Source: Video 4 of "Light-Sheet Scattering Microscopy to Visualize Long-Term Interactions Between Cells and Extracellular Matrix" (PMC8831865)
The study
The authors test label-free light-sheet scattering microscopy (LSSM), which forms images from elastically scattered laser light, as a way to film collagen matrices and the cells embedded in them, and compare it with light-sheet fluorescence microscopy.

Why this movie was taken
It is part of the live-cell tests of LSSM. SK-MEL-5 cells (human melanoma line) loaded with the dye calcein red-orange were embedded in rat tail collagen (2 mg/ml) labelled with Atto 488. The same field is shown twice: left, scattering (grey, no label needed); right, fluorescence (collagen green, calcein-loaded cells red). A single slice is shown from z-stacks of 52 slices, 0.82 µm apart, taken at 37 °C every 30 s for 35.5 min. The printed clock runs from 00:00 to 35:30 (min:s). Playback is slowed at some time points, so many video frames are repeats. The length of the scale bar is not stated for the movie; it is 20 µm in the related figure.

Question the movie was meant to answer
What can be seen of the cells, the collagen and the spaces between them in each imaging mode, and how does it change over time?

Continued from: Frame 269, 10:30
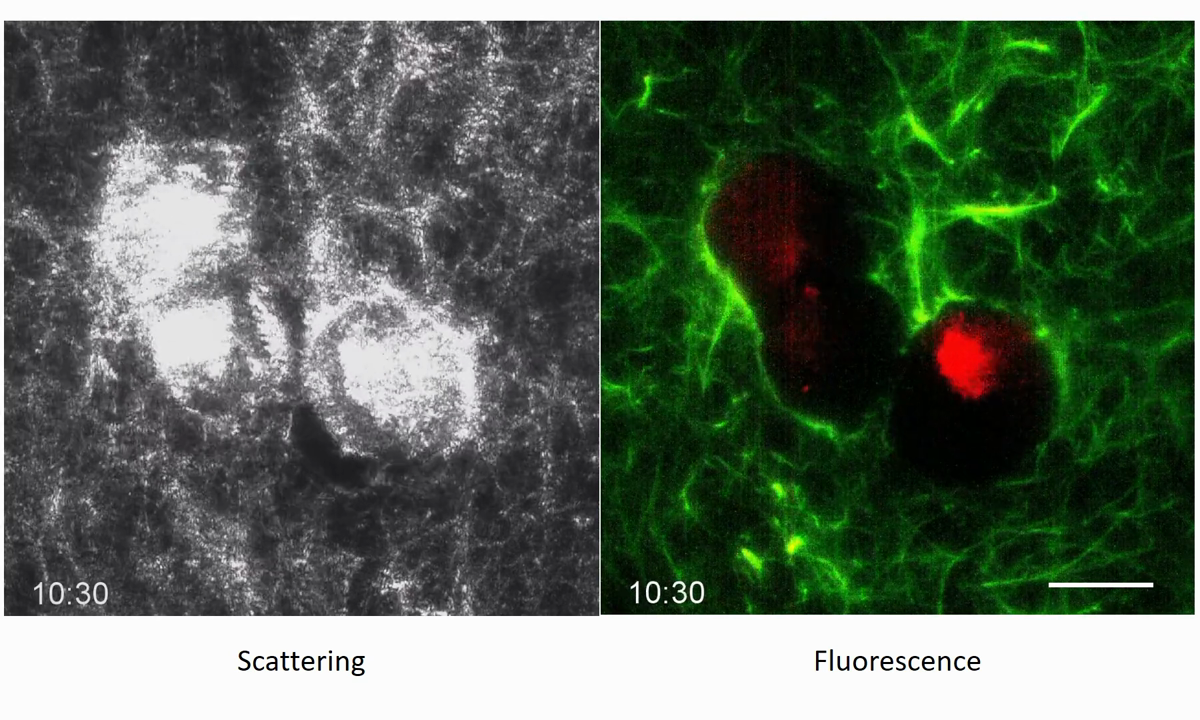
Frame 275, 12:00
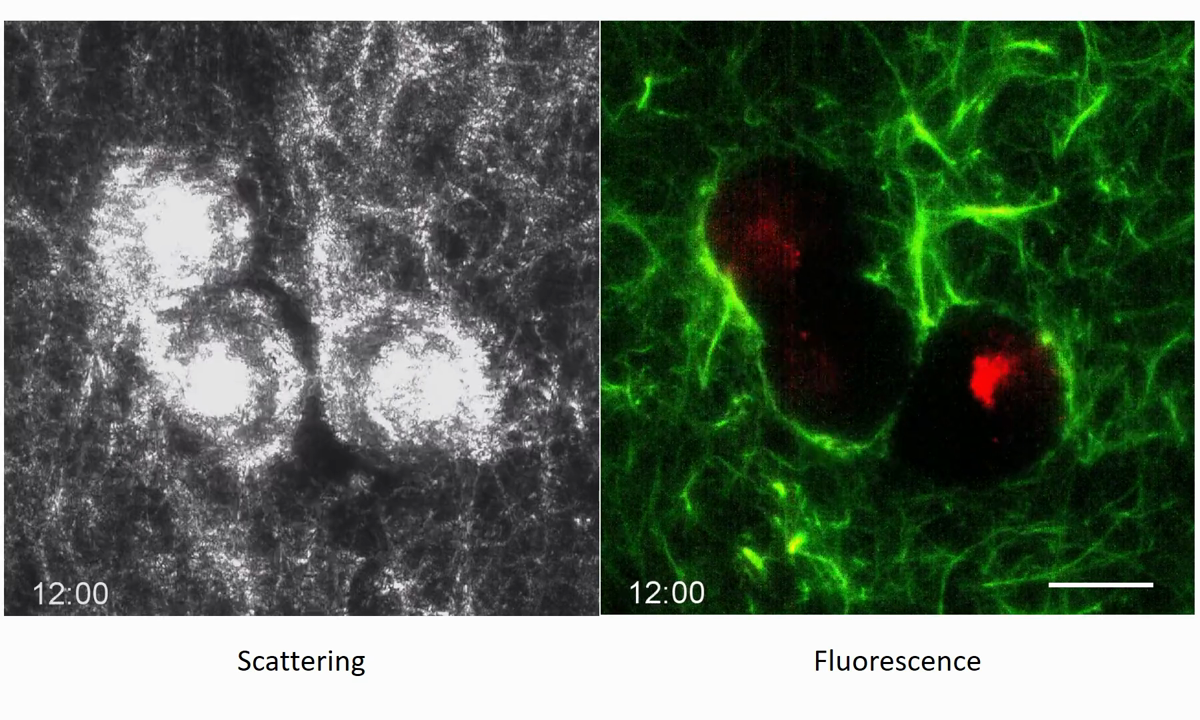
The melanoma cell that entered the cavity settles there as a separate, rounded body. Its scattering-dense core shifts about 10 µm further down and toward the third cell, ending inside a grey zone and a bright rim. A dark cleft opens between it and the upper cell, though they still meet on the outer side. This makes two cells more likely than one extended cell. Fluorescence misses the cleft, merging both cells' dye-poor parts with it.

Collagen strengthens along the middle cell's lower margin and curves up toward the third cell, probably because the cell presses fibrils against the old cavity wall, although more fibrils entering the plane could add signal.

The third cell's scattering body shifts 2–3 µm away from its neighbour, while its calcein clump shrinks and moves farther, suggesting internal rearrangement or rotation. The dark crescent widens toward the middle cell, so the earlier filling has not lasted. Calcein in the upper and middle cells remains faint and patchy, yet both keep organised outlines, which argues against collapse.

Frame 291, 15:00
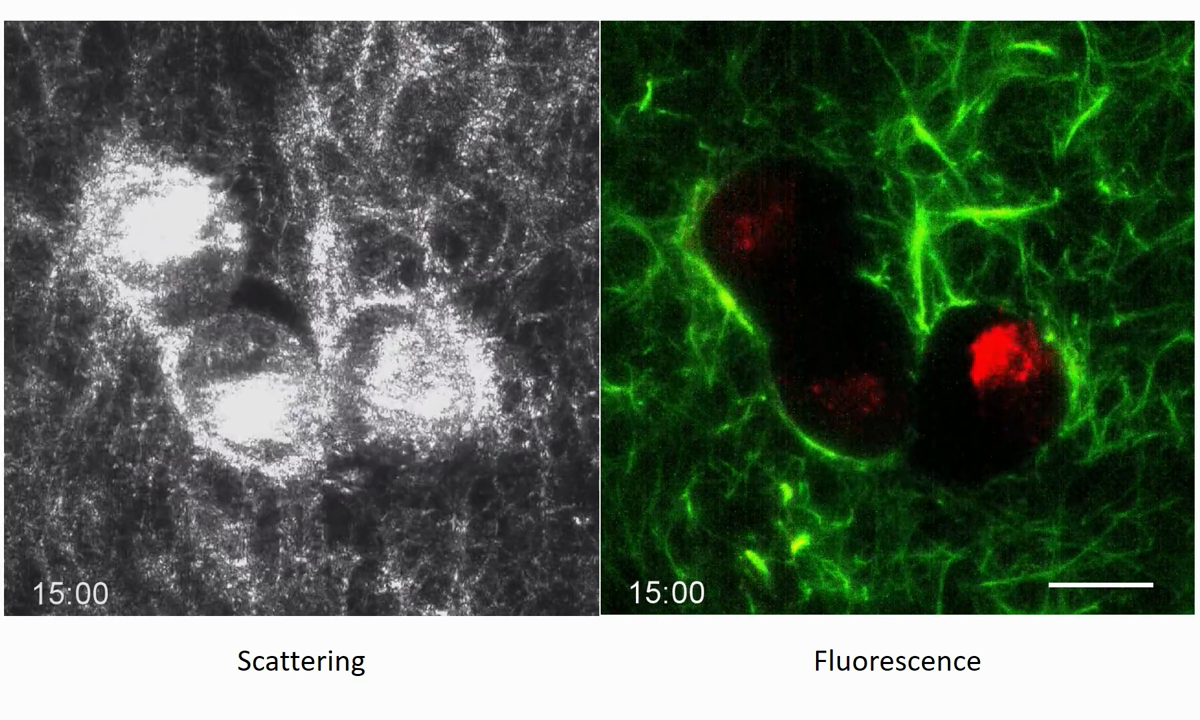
All three melanoma cells re-sort their contents again, and the upper and middle cells end with clear lobes facing each other. The middle cell's granular core, central at 12:00, slides about 9 µm within its cavity and flattens against the lower wall. Above it, scattering shows a rimmed grey lobe that fluorescence cannot tell from empty space. Calcein specks appear from 13:00 and spread into a patch around the core, so some dye is still held there. The lobe could be a large bleb or simply what rolling brings into the slice.

The upper cell's core and dye edge outward, and collagen bows out and brightens along that side, consistent with local pushing. Grey cell material narrows the cleft to a short dark pocket.

The third cell's calcein clump grows and brightens, probably as dye-rich cytoplasm enters the slice, so its earlier shrinkage need not mean dye loss. Its dark crescent persists through 14:00, then largely fills by 15:00, while distant bundles stay fixed.

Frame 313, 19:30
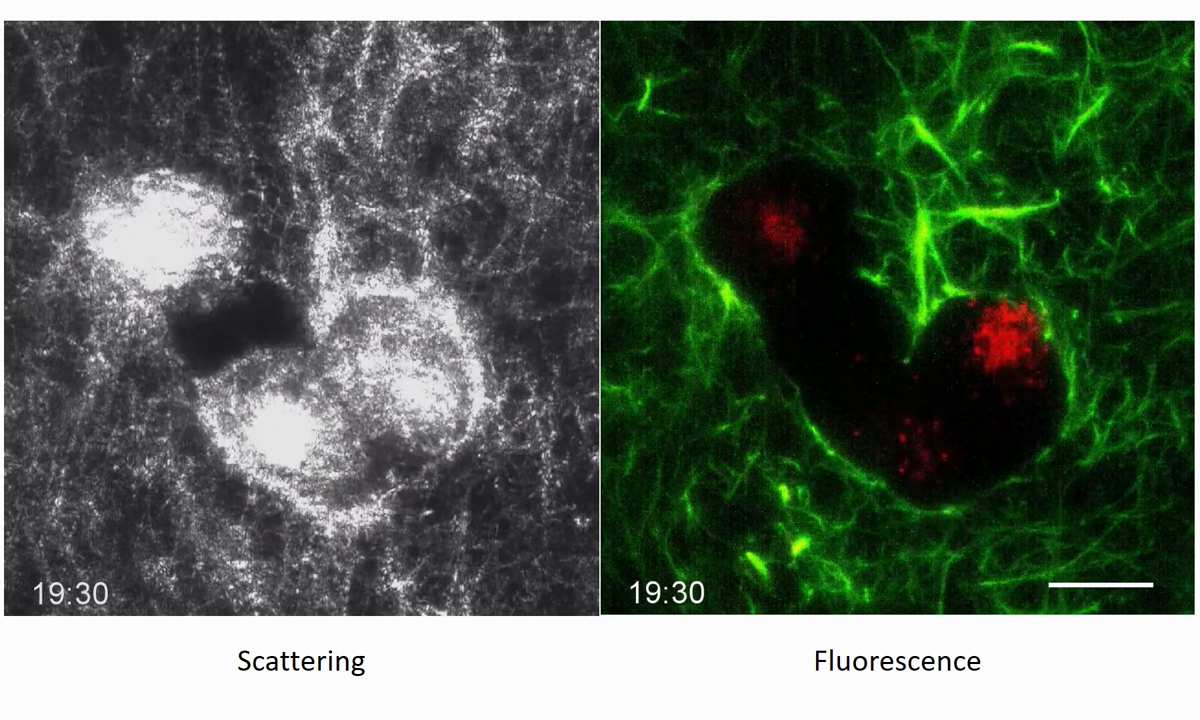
The middle melanoma cell leaves its cavity for the fibre-poor space beneath the third cell, probably following the path of least resistance. The crescent there reopens by 16:00, so its filling at 15:00 did not last. The middle cell then slides into it, its dense core moving roughly 6 µm, and only a small dark pocket remains. The collagen boundary bulges outward below the cell while nearby bundles stay fixed, which suggests local pushing, although a changed cell contour in depth could contribute.

Behind it, the cleft widens slowly, then the upper cell's clear lobe disappears between 18:30 and 19:30, leaving an open cavity. That loss is consistent with bleb retraction, or with the lobe leaving the slice. Collagen along the upper cell's outer side weakens, as if pressure there eased. Fluorescence shows only one dark, joined space throughout.

Calcein breaks into specks in the middle and third cells, and in the middle cell they lie ahead of the core, suggesting vesicle-held dye. The middle cell's clear lobe becomes granular as its contents redistribute or roll.

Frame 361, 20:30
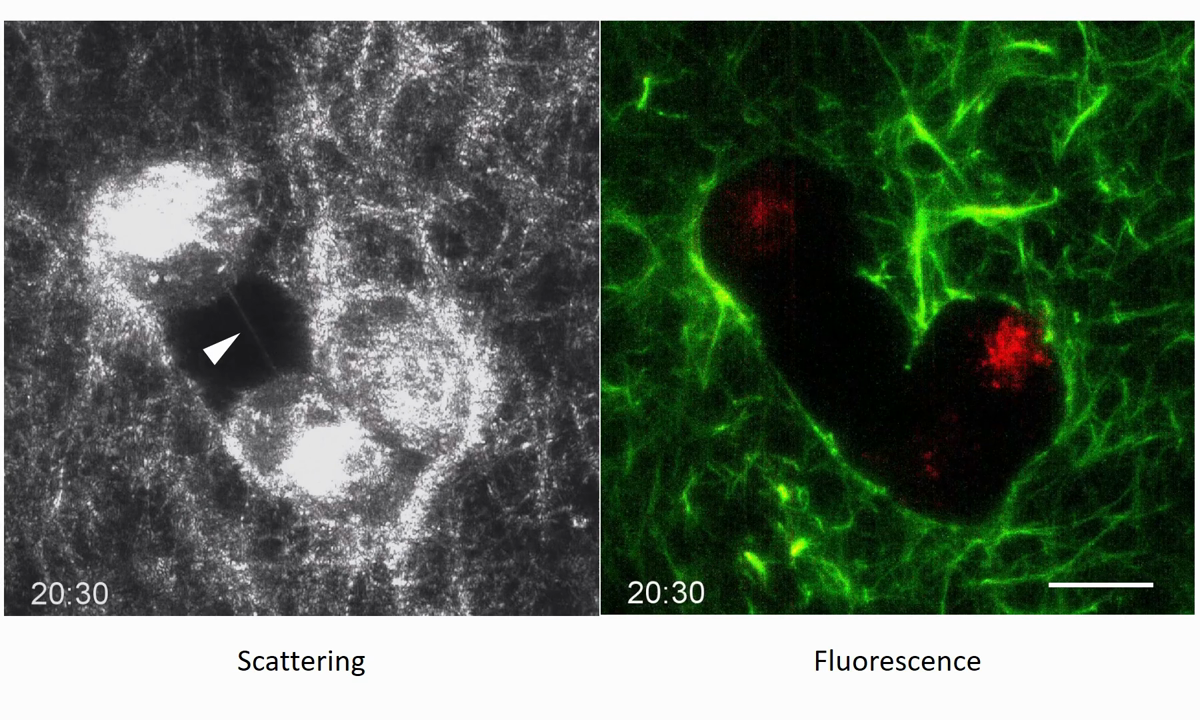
The upper and middle melanoma cells now appear joined by a thin, straight strand as they separate. Scattering shows it faintly at 20:00 and clearly at 20:30, marked by the arrowhead and spanning roughly 18 µm of otherwise empty cavity. It resembles the strands that bridged this space at 07:00–09:00. Its straightness suggests tension, so it is probably a membrane tether or retraction fibre, or a nanotube-like bridge. The gap was already open at 19:00 without a visible strand, so it may have been drawn into the slice rather than formed there. It carries no detectable collagen label or calcein, which argues against a well-labelled fibril but cannot exclude a weakly labelled one, nor show whether its lower end sits on the cell or on collagen just out of plane.

The middle cell's core travels about 9 µm farther beneath the third cell, leaving a rimmed, clearer lobe behind it, and its calcein specks fade. Cell material replaces most of the dark pocket ahead while the collagen boundary bulges farther outward, consistent with continued pushing. The upper cell puts out a grey lobe toward the cavity again, so its earlier loss was reversible, and collagen brightens along its outer side.

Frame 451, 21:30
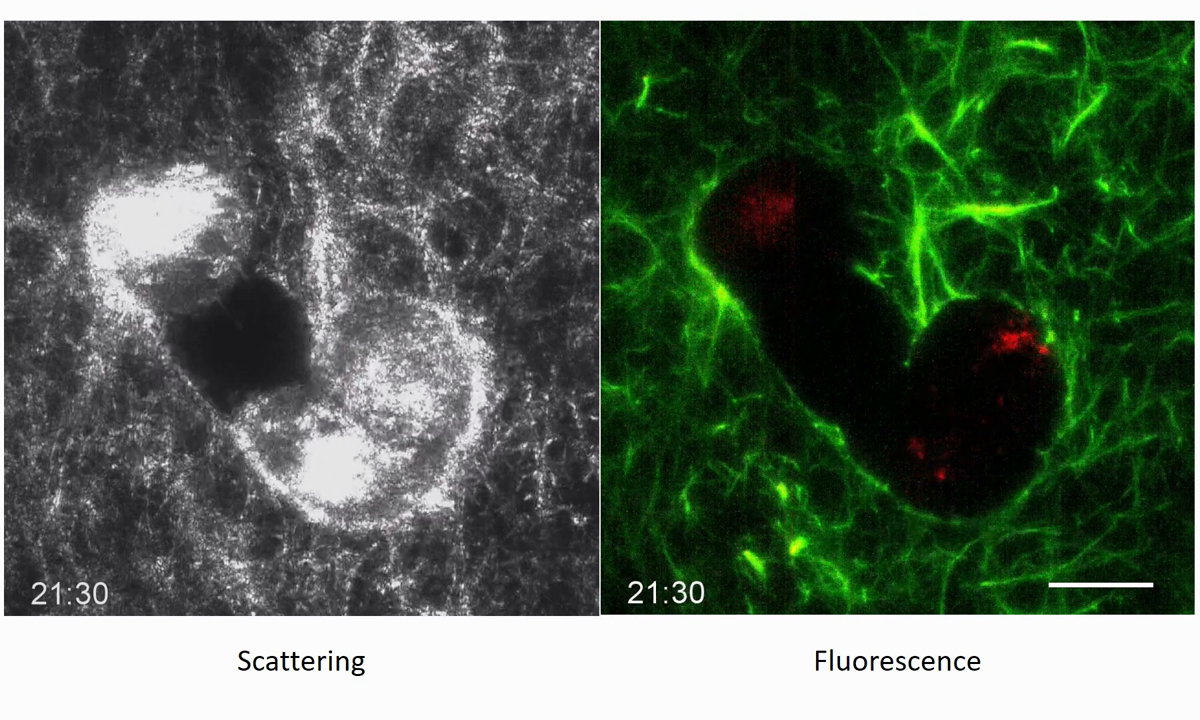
The strand between the upper and middle melanoma cells is disappearing from the middle-cell side. It spans about 18 µm at 20:30 but only about 12 µm at 21:00, and by 21:30 a stub of roughly 7 µm remains on the upper cell's clear lobe. The middle cell has probably let go and the upper cell is drawing the strand back in. A snapped membrane tether would usually recoil within seconds, so shortening over a minute fits filopodium-like, actin-driven retraction or tilting out of the slice better, and weakens the simple tension-tether reading.

The middle cell's fast advance has stalled, its core moving only 2–3 µm. Granular material fills the pocket between it and the third cell, and both now press into one rounded chamber whose lower collagen wall is smoother and bows outward, as expected from shared pushing.

The third cell's calcein shrinks to its outer upper edge while its scattering-dense material shifts toward the middle cell, suggesting rolling or rearranged contents. The upper cell barely moves.

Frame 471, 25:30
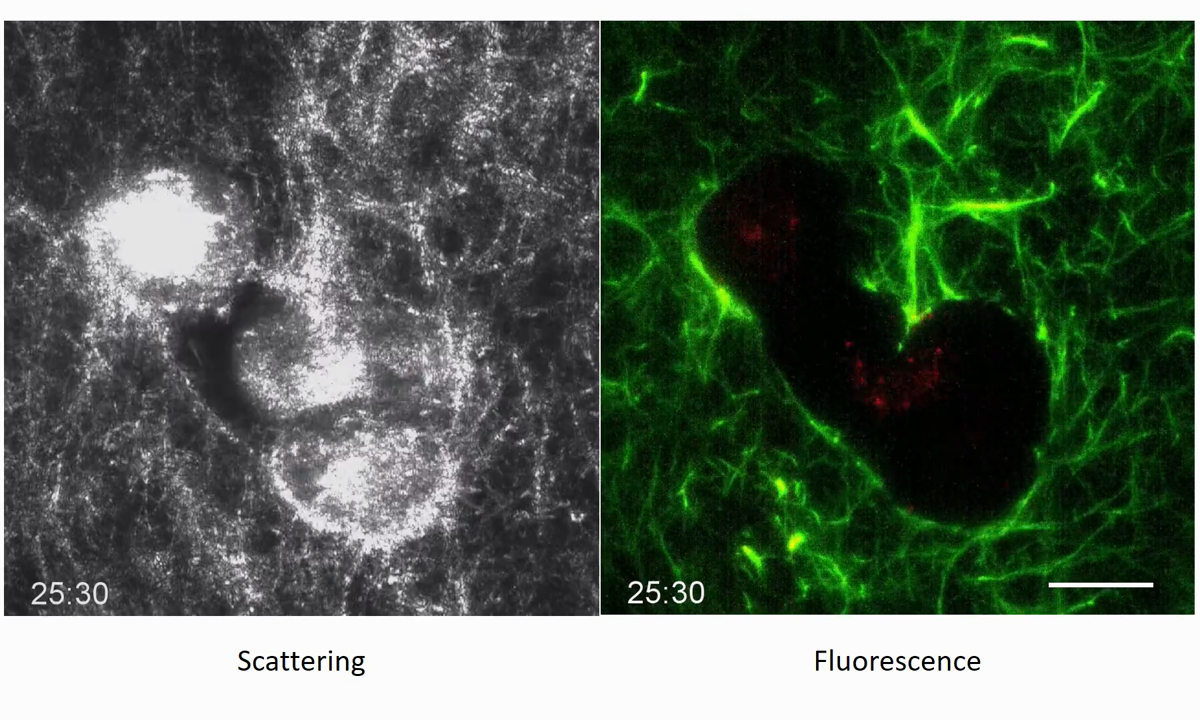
The paired melanoma cells rearrange, and one swings into the cavity. After little change until about 24:00, a scattering-dense core, probably the third cell's, shifts 10–12 µm toward the upper cell within a minute. By 25:30 its rounded body has reduced the cavity to a crescent, while the middle cell compacts beneath it behind a thin cleft. Calcein fades in the lower cell as specks appear in the advancing one, so the two cells could instead have swapped places by rolling or moving through the slice.

The collagen wall on the vacated side moves inward about 2 µm relative to the surrounding matrix, mostly after 24:30, consistent with elastic recoil once pushing eases, so the matrix deformation is partly reversible. Collagen brightens at the notch beside the advancing cell, probably through compression.

The strand is gone from the cavity by 22:00, but bright specks follow: a short rod on the upper cell's edge at 22:30, one speck near each side at 23:00 and one nearer the upper cell at 23:30. They may be remnants of the strand or shed fragments; whether any crosses the cavity is not resolved. The upper cell rounds up as its clear lobe becomes granular, its calcein fades and collagen along its outer side weakens.

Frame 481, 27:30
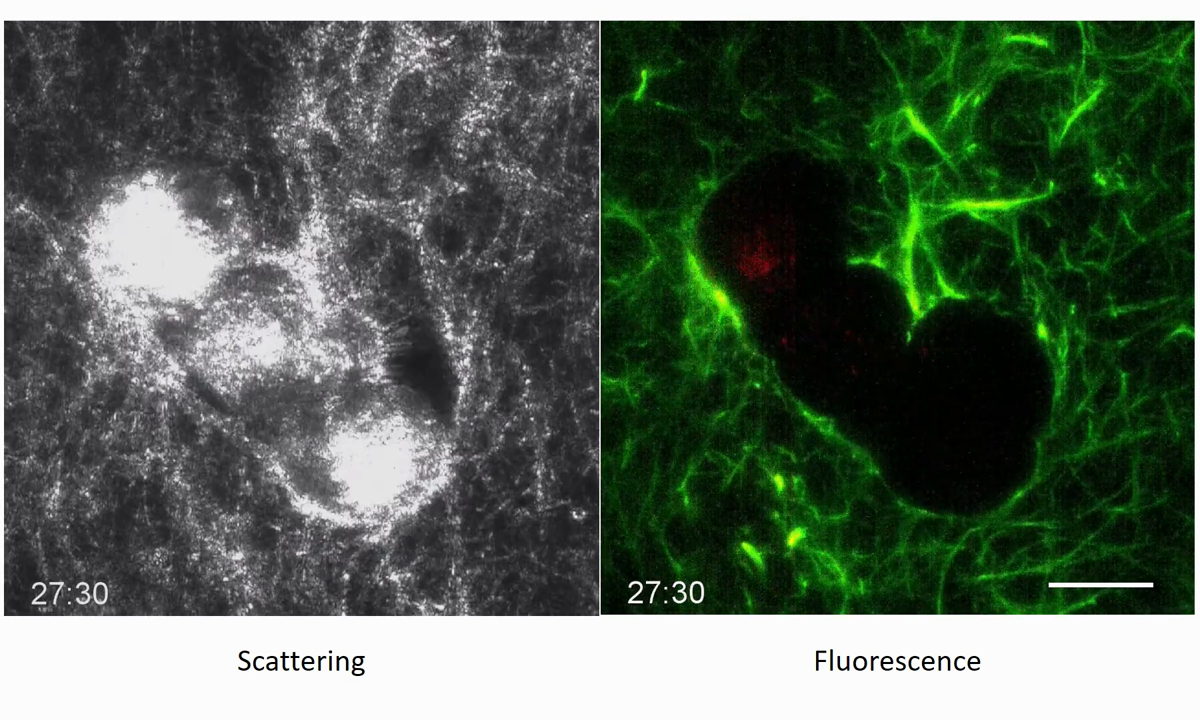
The advancing cell, probably the third, finishes crossing into the cavity and now touches the upper cell. Its core moves roughly 15 µm by 26:30, most of it in the first 30 s, then slows and dims, while grey material reduces the dark crescent to a slit. Behind it, a fluid-filled pocket opens from 26:00 along the collagen wall. The wall barely moves, so the matrix keeps this space open as the cell edge withdraws.

By 27:30 fine spikes project from that edge into the pocket. They are probably retraction fibres anchored to collagen or neighbouring membrane, though filopodia could look the same; fluorescence shows none of this.

The lower cell's granular core becomes denser and shifts roughly 6 µm toward the pocket, while its clear lobe expands on the opposite side, suggesting rolling or bleb growth. Collagen now curves over the advancing cell's upper margin, consistent with local pushing. Its calcein specks nearly disappear, through dye loss or movement out of plane, while the upper cell's dye gathers into a diffuse patch.

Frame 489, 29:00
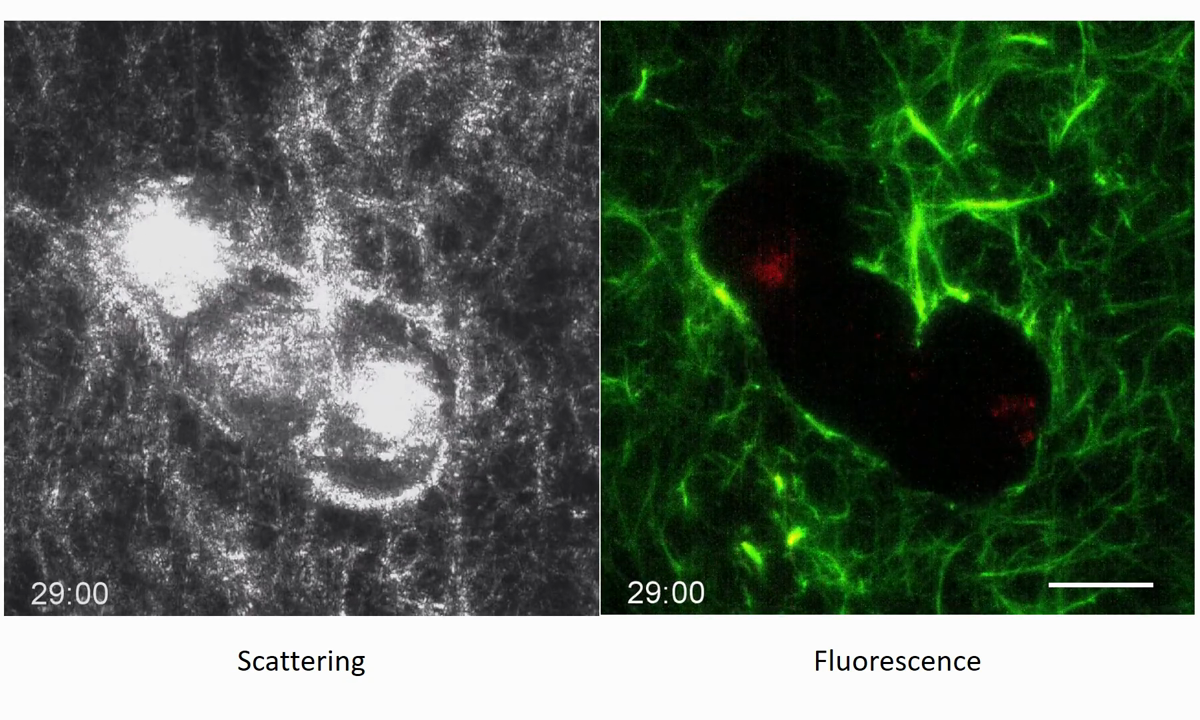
The lower melanoma cell turns back and fills the pocket left by its neighbour. Its dense core moves about 13 µm toward the collagen notch, half of that after 28:30, and the dark pocket shrinks, then becomes rimmed grey cell material by 29:00. A clear crescent opens behind the core inside a bright margin, probably a dye-poor lobe. The collagen wall at that end moves inward about 3 µm, again suggesting elastic recoil as pushing eases.

The spikes fade at 28:00 and are gone by 28:30 as their cell withdraws, which fits short-lived retraction fibres, though they may have left the slice. That cell's core disperses into an evenly granular body. A bright boundary now separates it from the lower cell; without collagen label, it is probably where their membranes meet.

Calcein reappears at the lower cell's outer side, so its earlier disappearance was not complete dye loss. The upper cell's core shifts about 5 µm toward its neighbours.

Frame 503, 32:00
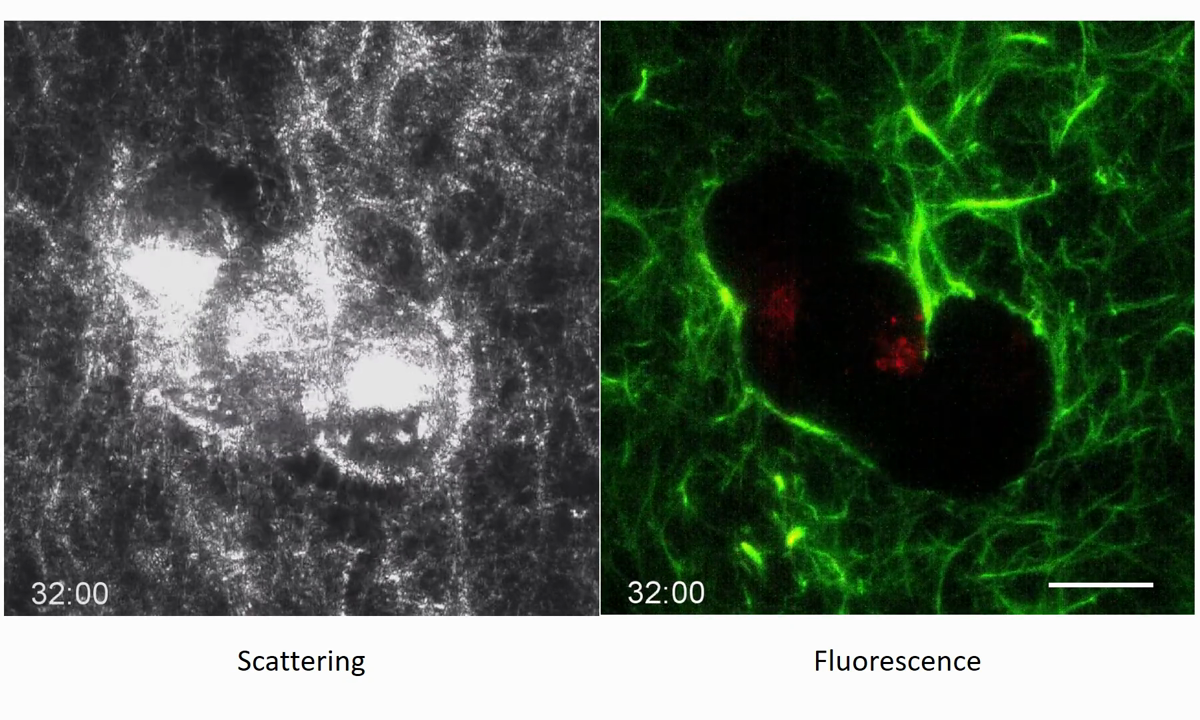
The upper melanoma cell squeezes down along the cavity wall toward its neighbours, with granular material and calcein extending into the space beside the central cell. The collagen there bows outward by about 4 µm and leaves a shallow waist above, consistent with local pushing. A clear lobe grows at the trailing end from 29:30. By 32:00 a black, fluid-filled pocket lies beyond it, so the cell edge has withdrawn without the matrix closing in.

The central cell, probably the third, gathers its granules into a denser core near the collagen notch. Calcein reappears there at 30:30 and persists as specks, so its earlier near-disappearance was largely movement out of the slice or redistribution rather than complete dye loss.

The lower cell's core settles 4–5 µm upward, and a row of bright granules, perhaps vesicles, persists in its clear lobe. Its rim draws back slightly and a dark gap opens against the wall, while its calcein fades again. Fluorescence shows both new pockets and the clear lobes as one dark space.

